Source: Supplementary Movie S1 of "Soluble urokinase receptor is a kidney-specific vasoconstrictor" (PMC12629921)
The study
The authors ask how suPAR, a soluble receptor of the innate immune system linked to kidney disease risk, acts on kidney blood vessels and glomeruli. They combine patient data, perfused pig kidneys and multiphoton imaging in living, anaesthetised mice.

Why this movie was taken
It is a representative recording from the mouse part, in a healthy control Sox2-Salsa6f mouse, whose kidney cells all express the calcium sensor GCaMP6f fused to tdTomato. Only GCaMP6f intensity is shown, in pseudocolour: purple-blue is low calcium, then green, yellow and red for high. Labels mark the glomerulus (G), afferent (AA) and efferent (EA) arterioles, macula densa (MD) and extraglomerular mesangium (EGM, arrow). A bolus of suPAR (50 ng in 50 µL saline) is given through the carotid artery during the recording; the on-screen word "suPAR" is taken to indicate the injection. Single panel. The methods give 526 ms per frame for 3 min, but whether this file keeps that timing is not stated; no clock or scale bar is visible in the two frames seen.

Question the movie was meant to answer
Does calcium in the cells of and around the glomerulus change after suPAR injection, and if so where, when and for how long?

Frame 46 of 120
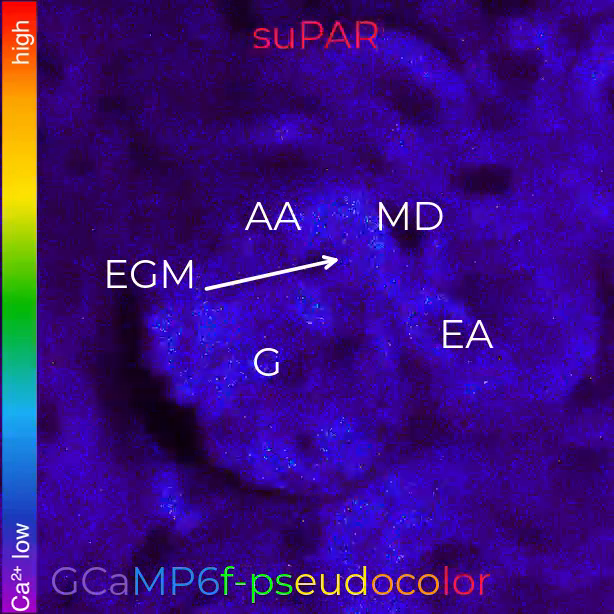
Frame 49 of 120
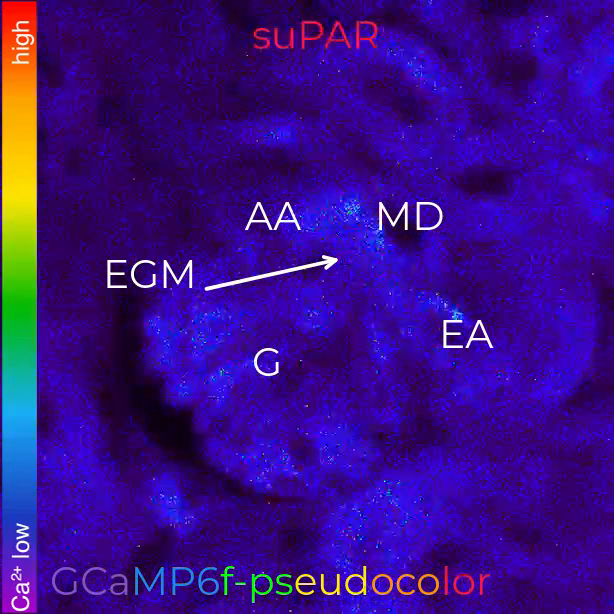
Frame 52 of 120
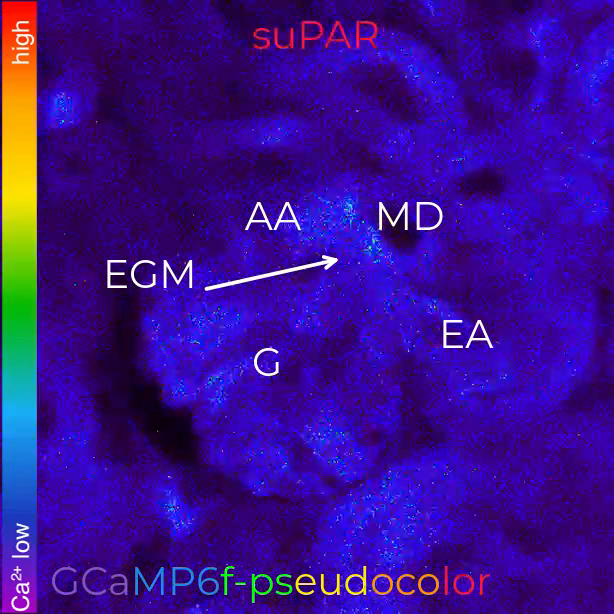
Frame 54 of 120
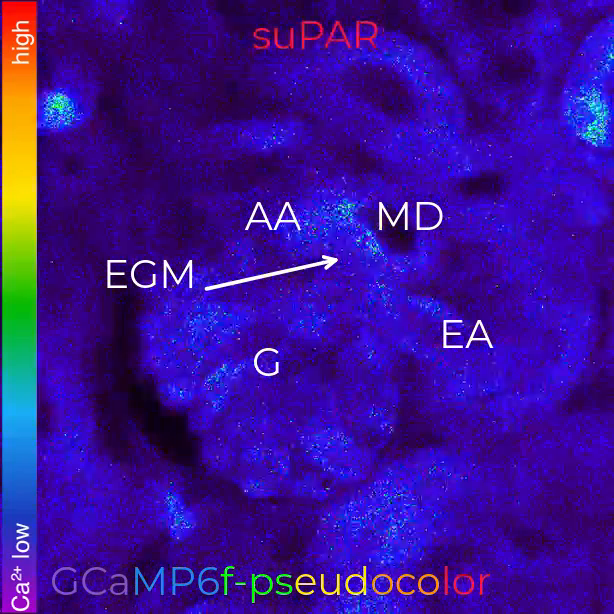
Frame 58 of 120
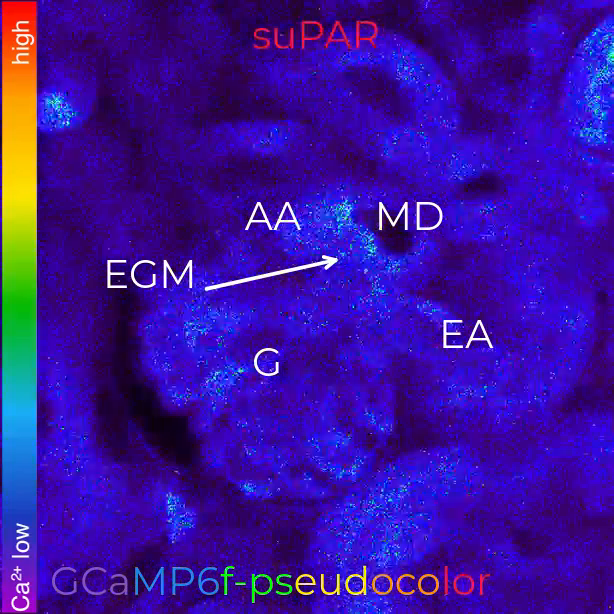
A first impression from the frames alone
The efferent arteriole fires alone, with a longer and stronger event after suPAR than before. Seen: both walls flash at frame 35 for about three frames. They rise again at frames 101-113, brighter and several times longer, while the afferent end is near rest. The plane resembles baseline both times. The late event begins only after the pole has recovered. Inference: efferent wall cells probably have their own activity, which explains the first event; the longer second event could be natural variation, or sensitisation or rebound after suPAR. The notes favoured spontaneity without considering potentiation. Independent efferent activity would allow filtration pressure to be adjusted separately from inflow.

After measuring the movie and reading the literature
Kidney outflow vessel flashes twice, not comparably
The wall of the small vessel leaving one mouse kidney filter gave one brief calcium flash before suPAR and one longer flash as the suPAR response faded, but the second began before the vessel had settled, in a shifted view and partly at another site, so this movie cannot show that suPAR strengthened it.

Nothing here can show that suPAR changed the efferent arteriole's own activity. There is one mouse, one vessel, one flash before the drug and one after, and no saline recording; the only other movie shows a pig-kidney bench. The efferent arteriole carries blood out of the glomerulus, so independent firing there would matter, but cause was not testable.

What is seen is sound. At frame 35 both walls rise about 10 and 7 baseline SDs for one or two frames, in an unshifted plane, with afferent and mesangial boxes flat. Around frames 100-107 the vessel brightens again and gives the strongest bumps in the field. Neither event is solitary: another spot flashes almost as strongly at frame 40 (45.4 against 46.9), and tuft spots light at frames 97-101.

The comparison fails at several points. The efferent wall had not settled: its lower side stayed raised to frame 97, dipped part-way, and reached rest only after about frame 111. The plane differs from baseline (registered correlation about 0.80 against 0.93). Footprints overlap only partly. 'Stronger' depends on the reference: following the same lower-wall segment, the late flash rises 40.6 above its pre-event level against 45.0 at frame 35, but 68.0 if measured from afterwards; the upper wall is larger or smaller depending on registration. 'Longer' survives, at 2-5 frames against 1-2, partly because distal lower wall joined in that did not fire before.

Best account, about 50%: ordinary intermittent transients in efferent wall cells, the second riding on the fading suPAR response. A late phase or rebound of that response is close behind (about 32%). Potentiation is about 8%. Cell type is unresolved.

The paper says efferent muscle responds to suPAR. Neither flash is described in the passages read, nor plotted in Fig. 4, and supplementary legends S1-S5 cover other experiments. Spontaneous vascular smooth muscle transients are already reported in a sister mouse line (PMC11142747), whose video I could not see.

One detail is left as a lead. In the late event's lower wall the distal part peaks about 1.3 frames before the proximal part (interval 0.98-1.69). The upper wall does not establish it, and the frame-35 event shows no such order. That is one wall of one event; a wave is not shown. Saline recordings with the tdTomato and plasma channels would decide it.

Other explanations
1. Late phase, tail or rebound of the suPAR response. About 32%.
For: EA raised from f59 to f97 with only a partial dip; tuft spots also light at f97-101.
Against: a distinct peak that rises after the dip, with an order along the lower wall.

2. Potentiation of the same event by suPAR. About 8%.
For: 1152 against 499 bright px; longer half-width.
Against: 1 event against 1; registered lower-wall amplitude over pre-event level not larger; upper wall larger or smaller depending on registration; plane and footprint differ. Decisive test, saline or repeated baseline events, not available.

3. Motion or focus bringing bright wall into view. About 8% for event 2, under 3% for event 1.
For: the plane differs and drifts after f106; no tdTomato to exclude it.
Against: registration is steady over f100-106 (about 6, -8 px; r 0.80-0.81) while the wall brightens and fades.

4. Noise or compression. About 2%. Both events top field-wide scans, though event 1 only narrowly (46.9 against 45.4 elsewhere).

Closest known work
PMC11142747 (opened at passages), nearest: intravital calcium imaging of uninjected Sox2-GCaMP5-tdTomato mice. Same: preparation type, spontaneous vascular smooth muscle transients at the vascular pole, EA cells among those measured. Left as new: one two-wall EA flash with AA and EGM flat, and the distal-first order of one late event. Its Supplemental Fig. 2A and video were not seen and could already show such flashes.

PMC12695021 (opened at passages): juxtaglomerular cells of the terminal afferent arteriole oscillate in vivo, PIEZO2-dependent; Piezo2 enriched in efferent arteriole cells. No EA calcium recording found there.

PMC11466195 (opened at passages): agonist calcium responses and AA/EA diameters in Ren1d-GCaMP5 mice. No isolated EA events found.

PMC4188025 (abstract only): smooth muscle calcium and vasomotion in mouse ear arterioles.

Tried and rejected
Duplicates, noise scans, drift and focus, footprint overlap, matched-segment amplitude and order test, non-EA baseline peaks. The unregistered plane correlation exaggerated plane loss and is not used. One script failed, rerun as a check. Large tracked boxes partly under the EA label gave a late lower-wall peak of only 198 at f104, against 192 at f97: against a large second event. The first version's statement that frame 35 is clearly the leading baseline flash is narrowed, since a non-EA spot comes within 1.5 units. Time per frame not assumed; lumen not measured (label covers it, no plasma channel). Searches aimed at efferent or vascular-pole calcium found no isolated EA event.

